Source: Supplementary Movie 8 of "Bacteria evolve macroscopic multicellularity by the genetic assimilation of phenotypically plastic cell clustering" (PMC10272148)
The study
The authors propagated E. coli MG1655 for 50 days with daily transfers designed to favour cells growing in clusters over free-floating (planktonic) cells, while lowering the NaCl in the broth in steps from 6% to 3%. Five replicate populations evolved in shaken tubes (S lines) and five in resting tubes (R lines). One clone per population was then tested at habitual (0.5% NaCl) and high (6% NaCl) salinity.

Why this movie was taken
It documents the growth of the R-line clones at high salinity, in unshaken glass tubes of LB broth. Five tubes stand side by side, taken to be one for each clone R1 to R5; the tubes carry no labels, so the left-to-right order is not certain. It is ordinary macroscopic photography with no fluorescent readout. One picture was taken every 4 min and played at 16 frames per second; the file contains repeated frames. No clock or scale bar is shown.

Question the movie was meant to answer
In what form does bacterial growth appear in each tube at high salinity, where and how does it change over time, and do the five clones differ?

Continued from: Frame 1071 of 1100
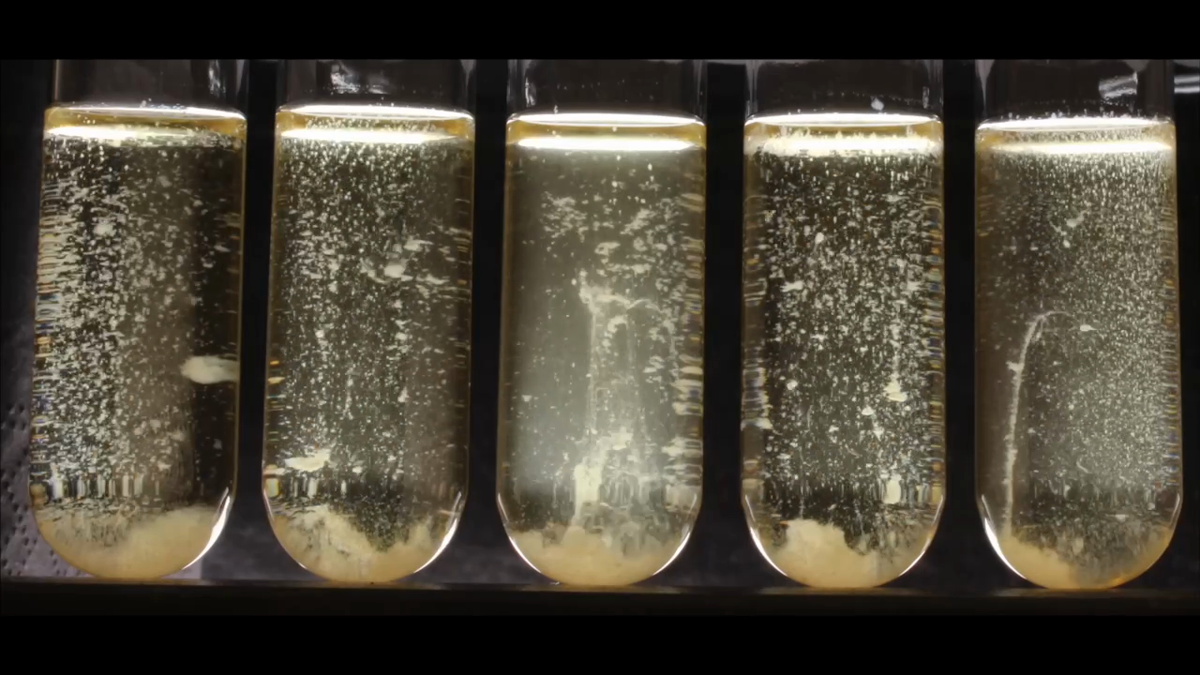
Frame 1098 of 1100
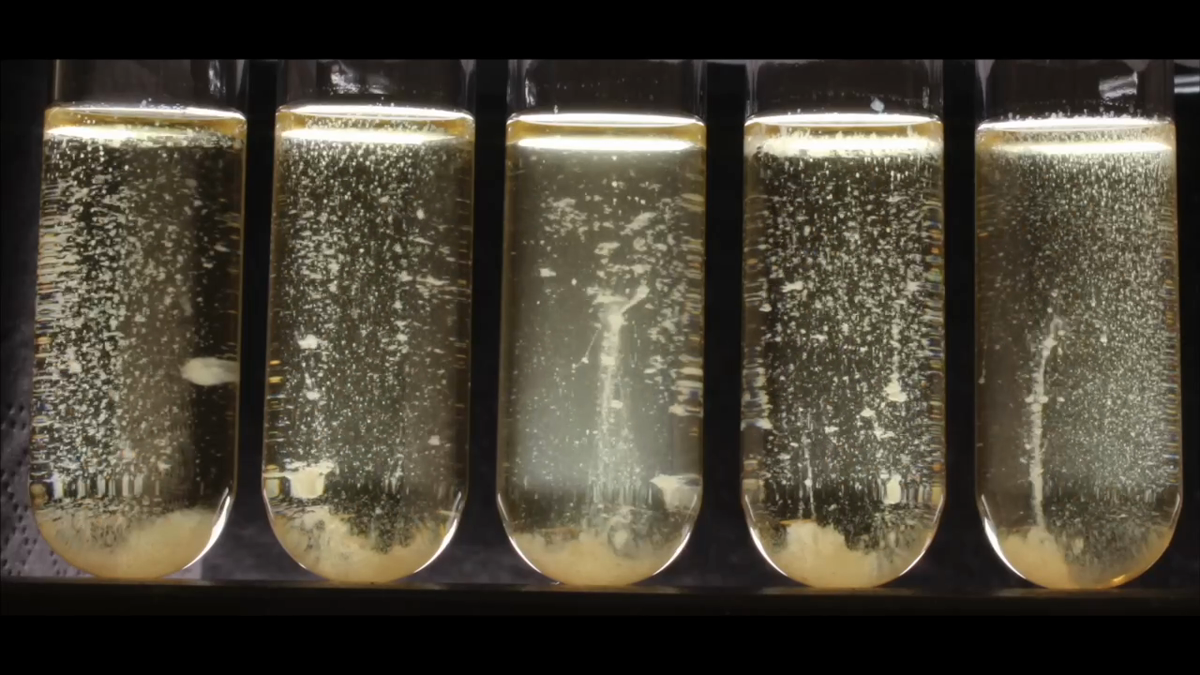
The five clones end the movie in the same clumped state, and over this last stretch, about an hour, mainly their bound cells are rearranged. In the third clone, the stump and fine strand left by the collapsed arch merge into a single taller trunk with a branched top. One small floc hangs from it by a thread, direct evidence that a cohesive material, probably matrix or adhesin fibres, links the cells. A new mass also gathers against the glass near the bottom, and the haze thins somewhat.

The fifth clone's stalk reaches out an arm that droops and is then lost; a floc low in the broth soon afterwards is probably the detached piece, so flow can exceed the strength of the bonds. The second clone's low wall mass thickens just above the sediment and slides only slightly, which suggests attachment to the glass, while smaller flocs circulate past it. The flocs of the first and fourth barely change; most are stuck to the glass.

The clones thus differ in timing, residual haze and aggregate shape, but all flocculate and form sediment. The fourth also ends with a ragged deposit along the air-liquid surface and the first, second and fifth with scattered flecks there; the third shows none clearly. Whether evolution caused this cannot be judged without the ancestor.

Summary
Five *E. coli* clones grew in unshaken, 6% NaCl broth, first as dispersed or finely clustered cells, then as cohesive flocs. The pictures start near frame 91, after a title card, and each lasts about two frames, so a frame is about 2 min; the times below count from the first picture, not inoculation. All tubes stayed clear at frame 219 (about 4.5 h), consistent with osmotic adaptation and growth below visible density. The fourth became cloudy by 345 (about 9 h), granular by 471 (about 13 h), and flocculated by 546 (about 16 h), its final collapse taking about 20 min. The other four became cloudy about 4 h behind it. The first three flocculated by 693 (about 21 h); the fifth was still largely smooth then and flocculated by 819 (about 25 h). Clearing broth shows that existing cells joined together. Afterwards, to 1098 (about 35 h), flow probably reshaped ropes and masses. Most fine flocs in the first and fourth tubes hold fixed positions from about frame 693 on, so they are probably attached to the glass, and the fourth slowly builds a pale deposit at the air-liquid surface.

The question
Growth appears first as turbidity, then as flocs throughout the broth, sediment in the rounded bottom, probable wall attachment and, late, surface deposits: a ragged band in the fourth, flecks in the first, second and fifth. A continuous pellicle cannot be told from the side. The movie answers form and timing clearly, but differences between clones only partly. Frame 471 shows the fourth leading; 588 shows it flocculated, the first three granular and the fifth smooth; 945 and 1098 show all five clumped. Long ropes rise in the third and fifth, and briefly in the first; the third stays haziest. The title card lists R1 to R5, presumably in tube order, but with one tube per clone and unknown inocula these differences may not be heritable. This movie alone cannot attribute clumping to evolution or salt. In companion movies the ancestor also clumps and forms ropes at high salinity, whereas the R clones at habitual salinity first grow into dense, smooth turbidity. This points to a salt-induced response that preceded evolution.

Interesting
First, ropes bend, branch and tear without dispersing, and a floc hangs by a thread (1098). The fifth's rope grew from a drifting thread whose head sank to the bottom (729 to 751). Cohesive material is very likely. The authors report that at high salinity cellulase, but not proteinase K, prevents the elongated clusters, so β-1,4-linked polymer is the best candidate. The related K-12 strain W3110 makes no cellulose because of a stop codon in bcsQ [PMC13432020], so the polymer's identity here needs testing with bcs mutants. Upward support by convection is a guess; tracer beads under controlled temperature would test it.

Second, the fifth clone passed the turbidity at which its neighbours were already granular, yet stayed smooth longer (693). Its adhesion may switch on later, or depend on growth phase rather than density. The delay is clear, its cause uncertain. Replicates with matched inocula, measuring cell counts, floc size and matrix expression together, would separate these.

Third, the third clone retains haze beside large aggregates (1098), perhaps non-adhesive variants, phase-varying cells or cells shed from flocs. The haze is clear, though thinning at the end; its origin is speculative. Isolating haze and floc cells, regrowing both at 6% NaCl and sequencing them would distinguish heritable from reversible states.

